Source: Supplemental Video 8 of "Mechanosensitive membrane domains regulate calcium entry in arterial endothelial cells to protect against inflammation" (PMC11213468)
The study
The authors culture human aortic endothelial cells (HAECs) as monolayers in flow chambers, apply laminar flow with a pump, and study how flow relates to cell shape, the plasma membrane, calcium signalling and inflammation.

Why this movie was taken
To follow living cells through the period of flow exposure, including one individual cell. The cells express the calcium reporter GCaMP (green, brighter when intracellular free calcium rises). Single panel, widefield fluorescence. Flow is 20 dynes/cm2, from left to right as the printed arrow shows. Flow lasts 0 to 48 h; at each hour a 10 min recording was made, so the film is a series of short recordings joined together. The methods give one image every 3 s for calcium imaging. The printed clock gives hours (0h in the first frame, 47h in the last usable one). According to the legend, a magnifying lens highlights one cell at 0, 3, 7, 21, 25 and 48 h. The white triangle at top left is not explained. No scale bar is visible in the two frames seen. No drug treatment is mentioned.

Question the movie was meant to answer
What do cell shape and the calcium signal do over two days of flow, in the monolayer and in the highlighted cell, and when and where in the cell does any calcium activity occur?

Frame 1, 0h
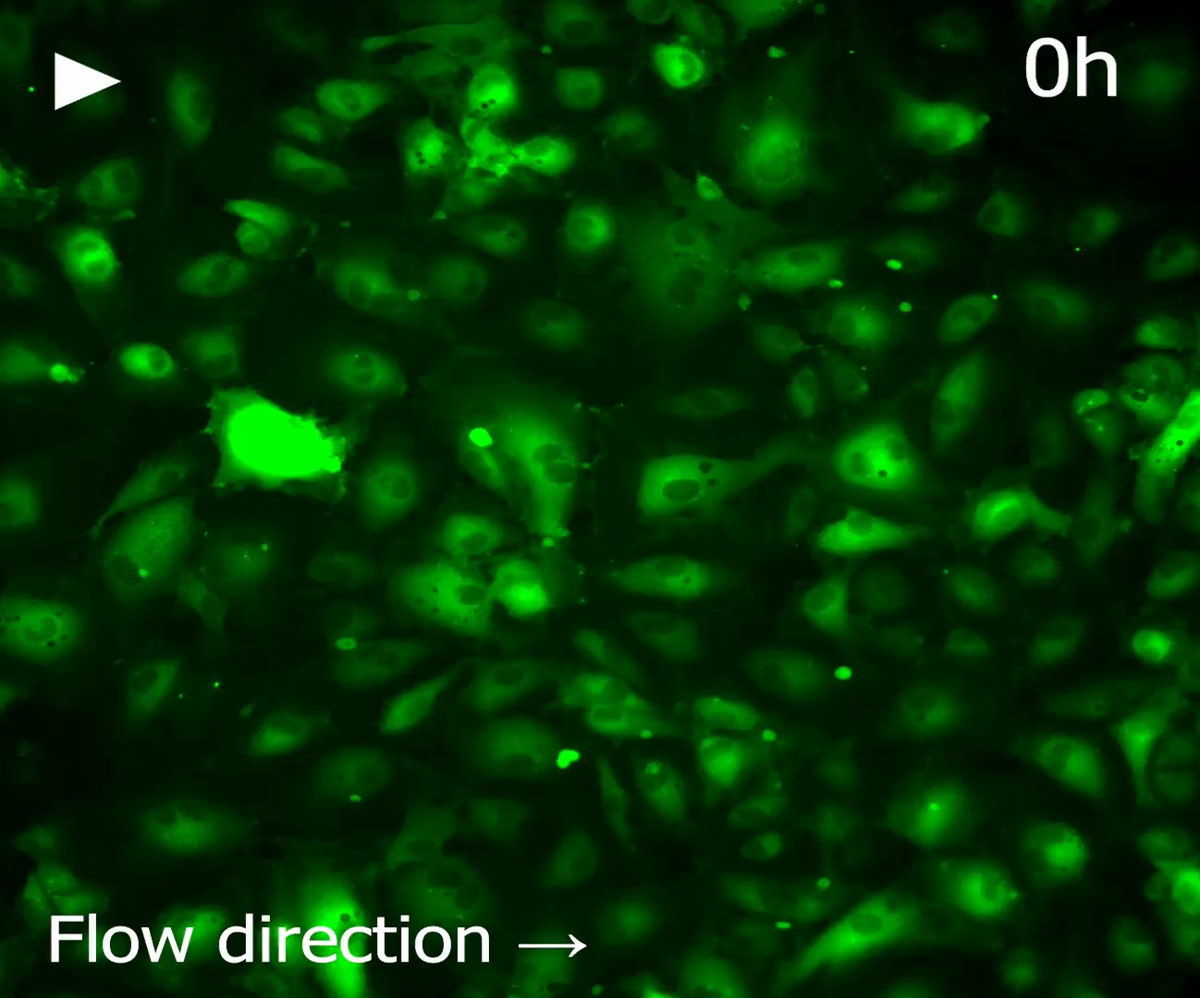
Human aortic endothelial cells line the artery and sense the drag of blood. In other work, shear acts on the plasma membrane, its caveolae, junctional complexes and channels such as Piezo1 and ATP-gated P2X4, and calcium enters or is released from the ER within seconds to minutes. Over a day or more of steady laminar flow, endothelial cells typically remodel actin and junctions, elongate along the flow and become less inflammatory. This experiment asks how the fast calcium response and the slow shape change relate over 48 h at 20 dynes/cm2, an artery-like shear, and whether calcium rises in particular parts of the cell.

At 0 h the monolayer has no flow-aligned polarity: most cells are rounded, polygonal or short spindles, with long axes pointing in many directions. GCaMP fills the cytoplasm and is dimmer over many nuclei, which appear as darker ovals. Dark spaces between labelled cells probably hold thinly spread or weakly expressing cells. Brightness varies widely, and one cell with a spiky margin saturates the detector. It may express more reporter, hold high calcium or be stressed; a single frame cannot separate these. No localized calcium event can be identified yet, so this frame mainly gives the shape baseline.

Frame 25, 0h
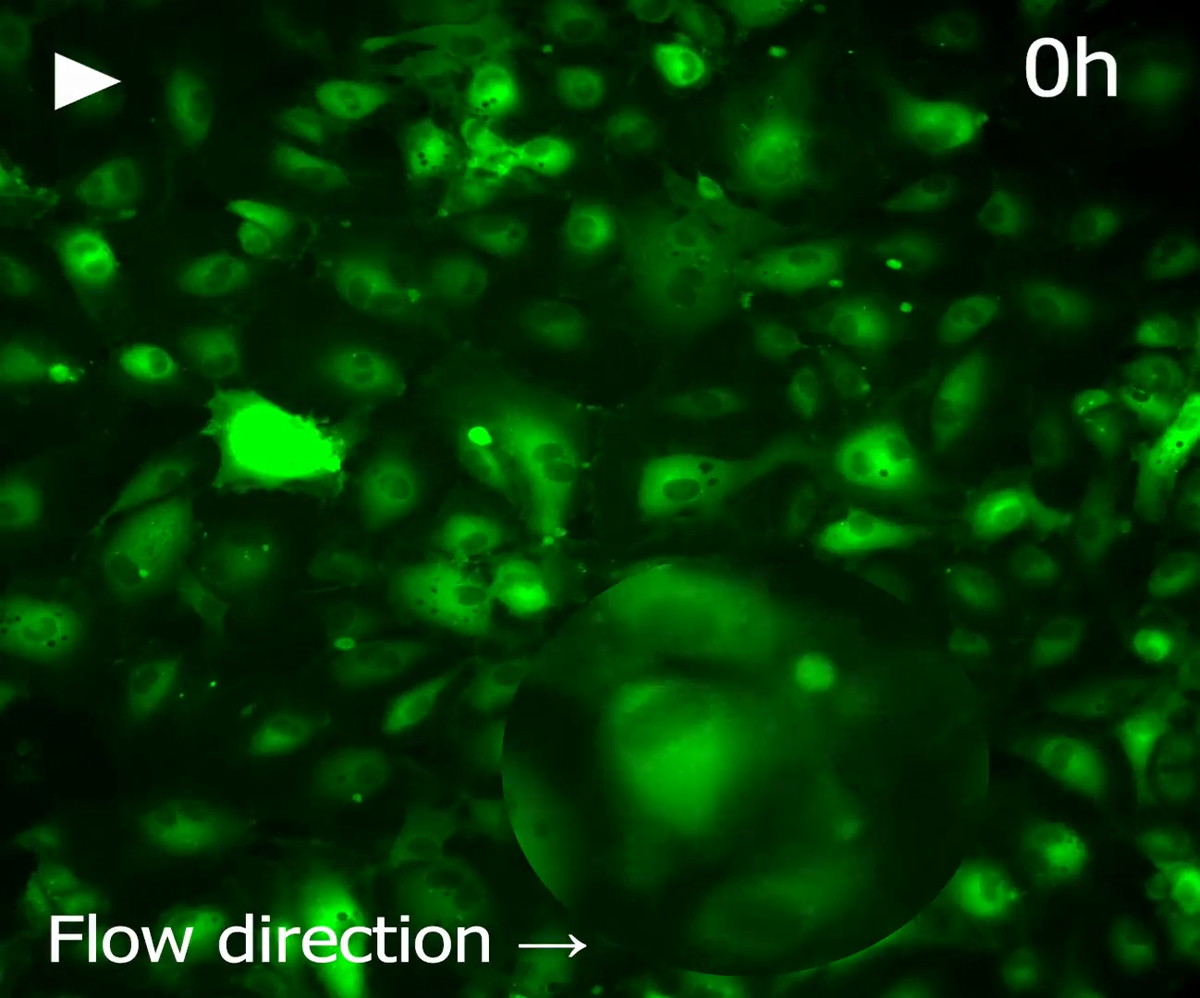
The monolayer stays at its starting state: no cell changes shape or shows a clear GCaMP rise, and no wave passes between neighbours. In other work, flow onset often triggers a calcium transient within seconds to minutes. None is visible here, but a brief one could have fallen outside these frames, and the exact timing of pump start is not shown. The saturated cell stays bright throughout, which argues against a short transient; high expression or lasting calcium overload remain possible, and saturation would hide any further change.

The lens now picks out the cell to follow. It is compact and wedge-shaped, roughly as long as it is wide, with no extension along the flow. Its GCaMP signal is strongest over the thick cell body and fades toward the margin, which in widefield probably reflects cell thickness rather than a local calcium rise. Neither its upstream nor its downstream edge stands out, giving a baseline for judging later polarity.

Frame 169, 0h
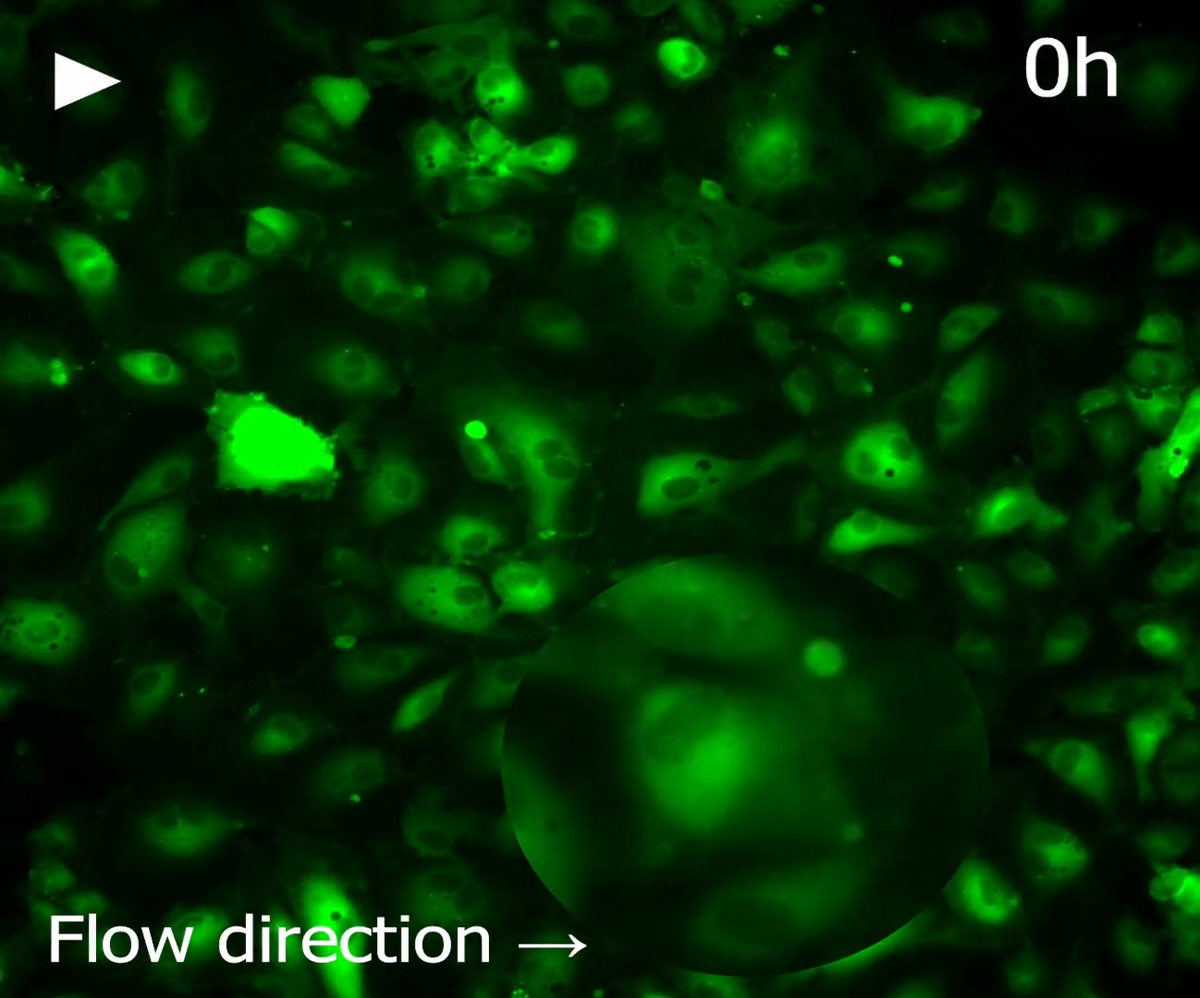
A few cells fire brief calcium transients in this first recording, while the monolayer otherwise adjusts only at cell edges and shows no collective alignment. An oval cell beside the saturated one, on its downstream flank, brightens by about half over the whole cytoplasm and returns to baseline within roughly a minute. Its shape hardly changes, so a calcium rise is more likely than thickening. A thin patch of cell margin near the upstream edge also brightens once and fades. Neither event spreads as a wave, and the start of flow is not marked, so I cannot tie them to flow onset.

A cell near the top contracts from an oval with a clear nucleus into a compact, angular body. Its GCaMP brightens as it does so, but thickening could explain that as well as a calcium rise. The saturated cell draws in part of its spiky downstream margin. Actomyosin contraction and protrusion probably drive these small changes, and flow may contribute, but ordinary motility would look similar.

The highlighted cell stays compact but becomes rounder. Its nucleus now shows as a darker oval on the upstream side, with the brightest cytoplasm beside and downstream of it. This asymmetry came on gradually, so it probably reflects nuclear position and cell thickness rather than a calcium transient.

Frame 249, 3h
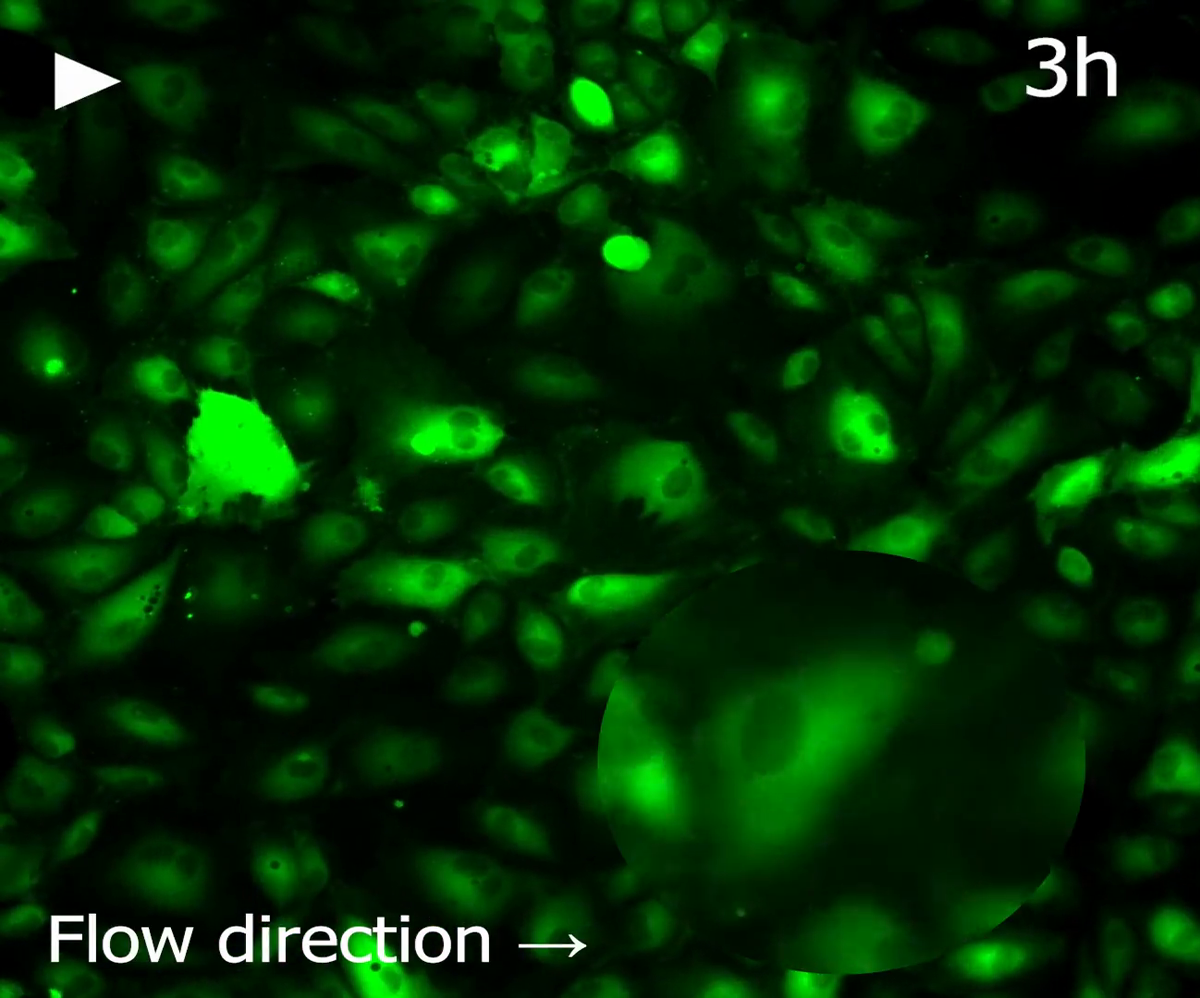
Over the first three hours, the monolayer turns over and rearranges more than it aligns. Several cells round up and brighten, and at least two of these then split into paired daughters that re-spread and dim, as in mitosis. Their GCaMP brightening therefore probably reflects mitotic thickening as much as calcium. Early flow has not stopped proliferation; in other work, sustained laminar shear does so over about a day. Some spindles now lie along the flow, but others remain oblique or rounded.

The highlighted cell has stretched into an oblique spindle, with its nucleus upstream and a tapering process pointing downstream. It has also shifted downstream, as most of the layer does in these hours. Flow may be carrying weakly polarized cells along, although drift of the field could contribute. Its GCaMP fades smoothly from the body, giving no evidence of an edge-localized calcium rise.

At 2 h one spread cell brightens across its whole body for a single sample and recovers by the next without changing shape, so it probably fires a calcium transient. No wave leaves it.

The saturated cell retracts its fringe and reshapes. Just downstream, a rounded neighbour shrinks to speckled remnants, probably by detachment or death.

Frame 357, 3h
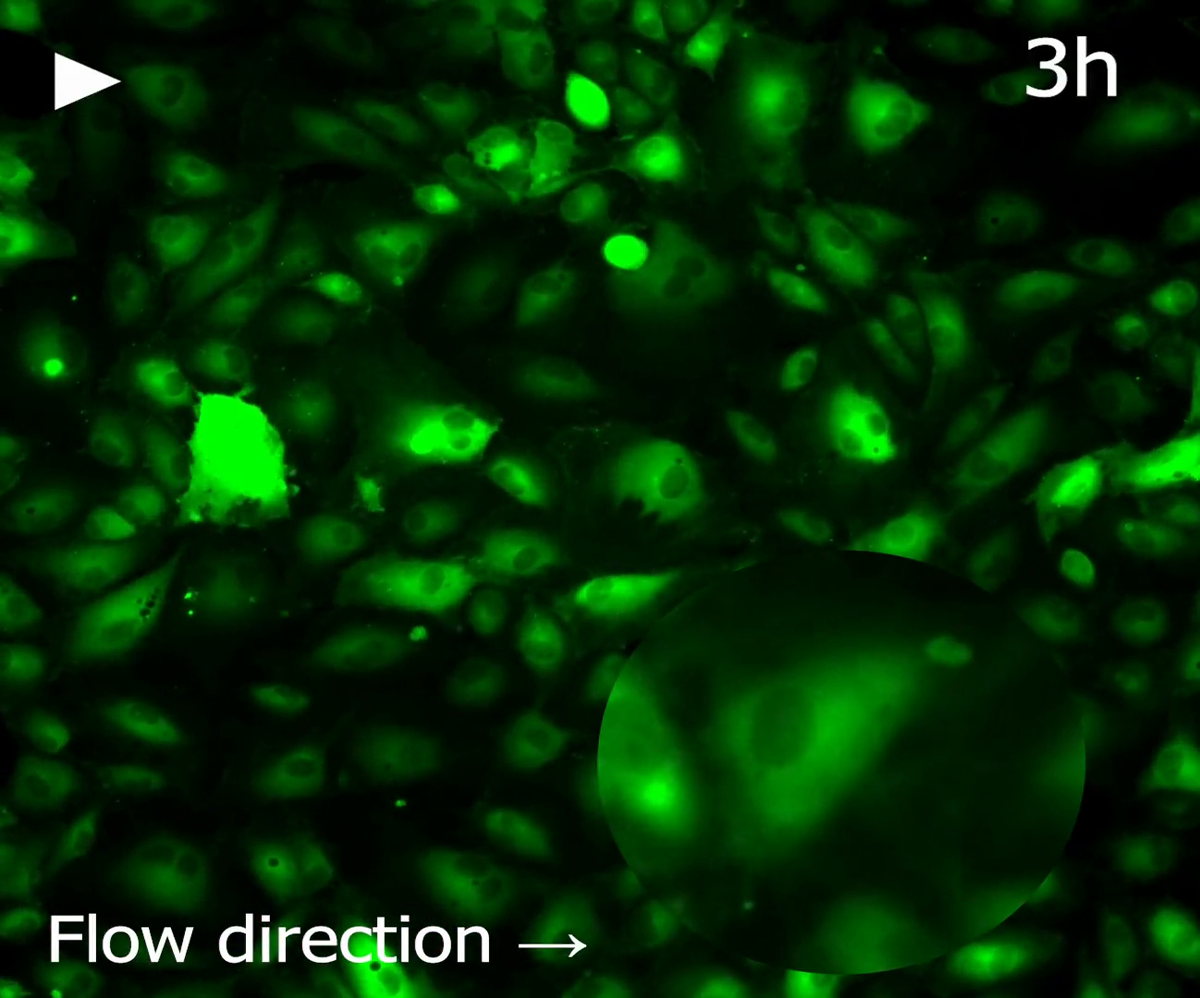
At 3 h most cells hold a steady calcium level while they remodel their edges, but activity is sparse rather than absent. One broad, spread cell in the upper layer, toward the downstream side, brightens over its whole body to about twice baseline and recovers within about half a minute. Its outline does not change, so this is probably a calcium transient that fills the cell, and no neighbour follows it. Alignment does not visibly advance, as expected if it needs hours of actin and junction remodelling.

The saturated cell progressively draws in its downstream margin and narrows, probably by actomyosin contraction. The speckled remnant beside it gathers into a more compact, angular piece, so it may be a contracting cell or fragment rather than passive debris, which makes death less certain. Two bright, rounded cells near the top do not divide, consistent with mitosis lasting longer than this recording.

The highlighted cell keeps its oblique spindle and upstream nucleus. The small body at its downstream tip changes shape repeatedly and once roughly doubles in brightness before dimming. It may be a separate fragment, a bleb or the cell's own tip, so compaction and local calcium cannot be separated. The highlighted cell's body does not follow it.

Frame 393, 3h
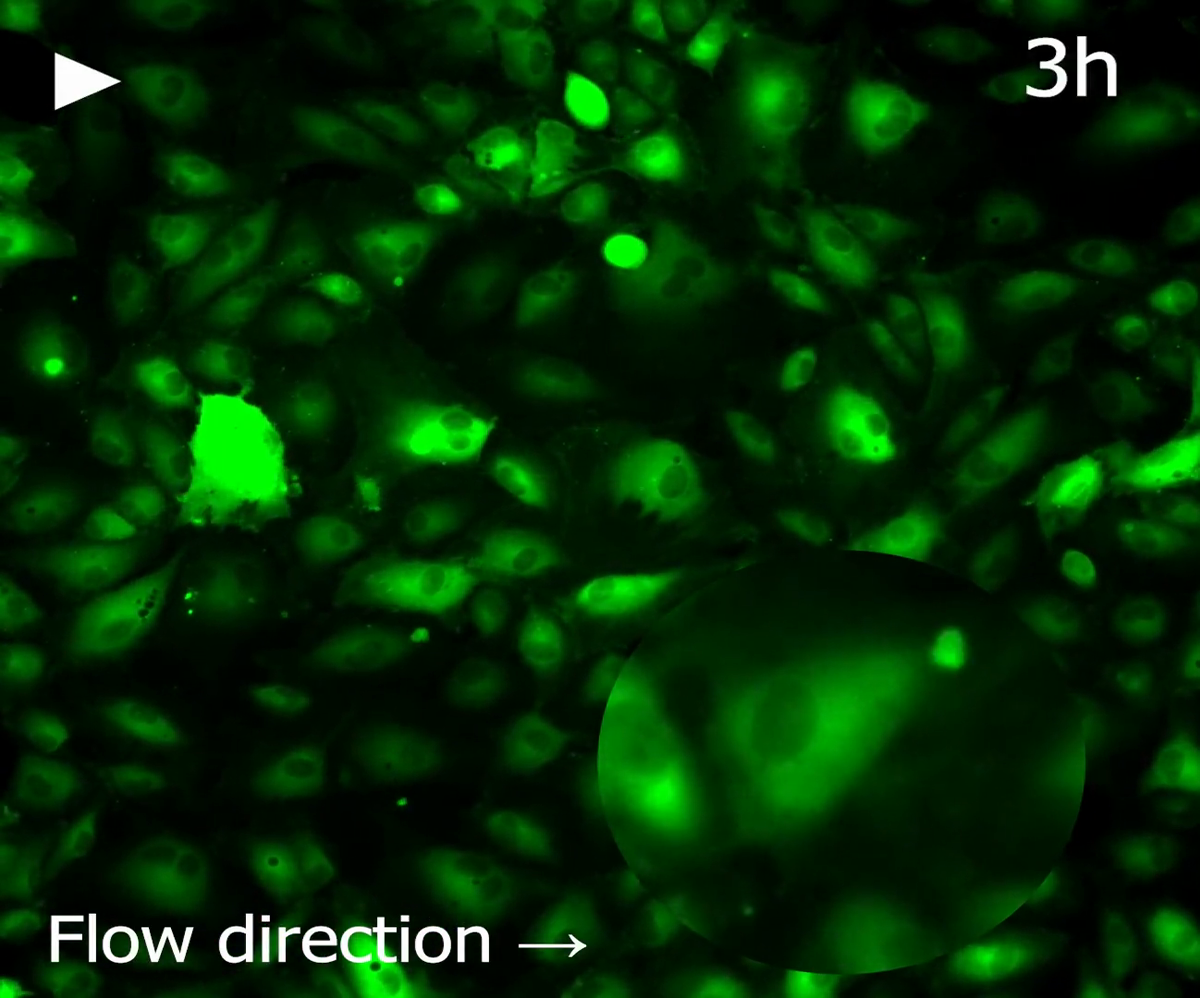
The highlighted cell fires a brief, polarized calcium transient, its first clear one. GCaMP surges to saturation in its broad end, on the flank and upstream half below the nucleus, while the downstream process barely brightens. About 12 s later the broad end is still near saturation and the rise in the process reaches its small peak, so the signal starts locally and spreads weakly along the cell. Most of it is gone by the following sample and baseline returns within about a minute, as SERCA and plasma-membrane pumps would clear it. Thickening cannot easily explain such a fast, reversible rise. The entry route is unseen: mechanosensitive channels, ATP-gated receptors or ER release are all possible.

A neighbour beside the firing end surges in the same sample but is already near baseline in the next, so the two cells start together and recover at different rates. Gap junctions, released ATP or a shared stimulus may link them. The flash also reveals a thin, ragged margin, so the cell is broader than the spindle I described. The small body at its tip brightens late and alone, perhaps by compaction or calcium.

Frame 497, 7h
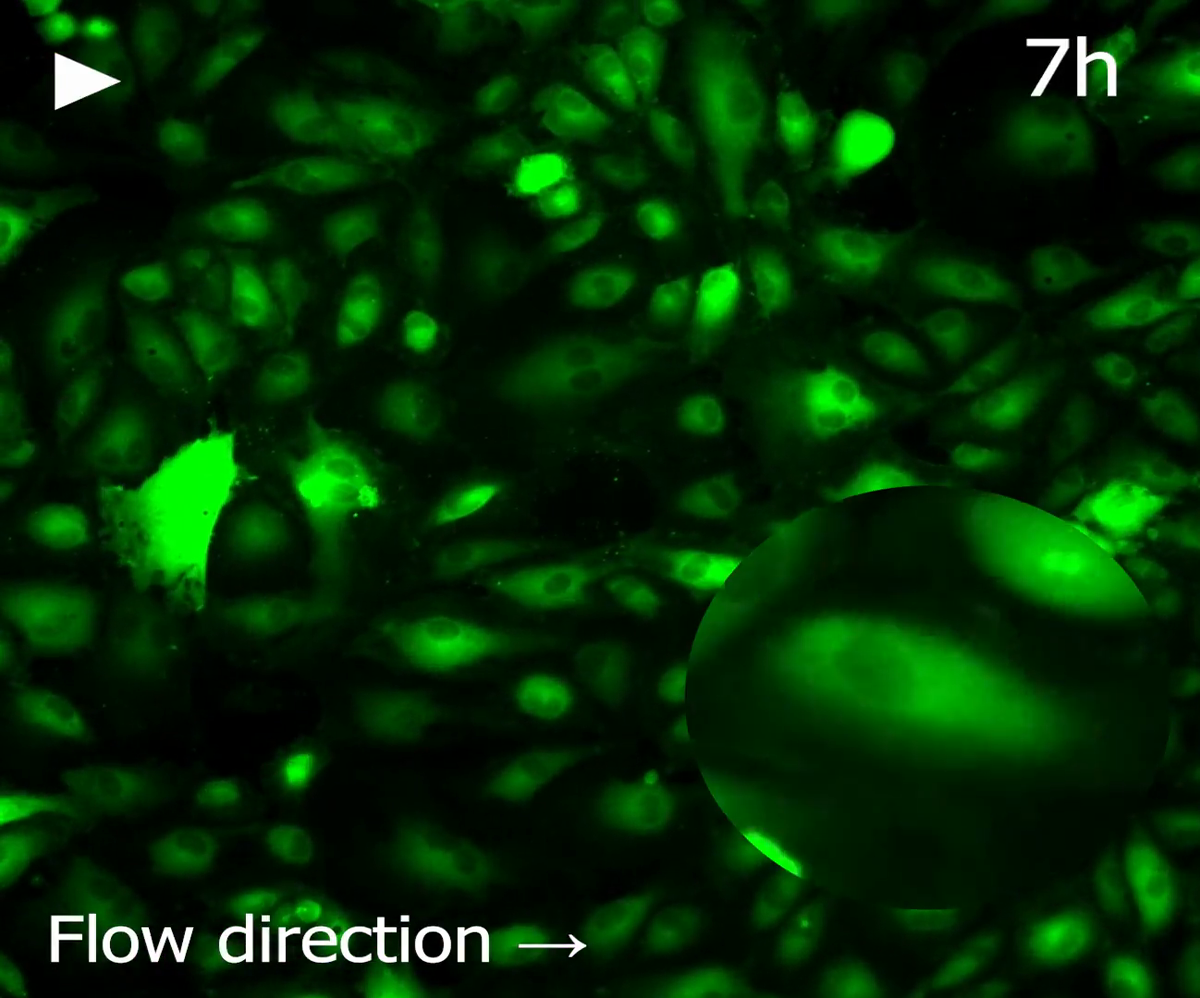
The monolayer is beginning to align, but unevenly: by 7 h more cells in its middle and lower parts are spindles along the flow, while many in the upper part stay oblique or rounded. This slow pace fits actin and junction remodelling.

Before the 3 h recording ends, a compact cell upstream of and beside the highlighted one fires a transient that fills its whole body, peaks for two samples and falls back to baseline. With the paired surge just before it, this shows several cells firing within minutes in one neighbourhood, each as a whole or nearly whole cell. Nothing visible connects them.

The highlighted cell has swung from its oblique axis to lie nearer the flow and become longer, with its nucleus still upstream and a tapering downstream end. Its GCaMP fades smoothly, so the 3 h surge left no lasting local calcium rise.

The saturated cell shifts upstream relative to many neighbours, extending ragged margins upstream and forming a smooth, concave downstream edge, so it is probably migrating against flow. A mid-field cell rounds and brightens by 6 h, then disappears by 7 h, leaving a dark gap; shear probably detached it, whether mitotic or dying. The apparently binucleate cell extends a cross-flow process, then shortens it.

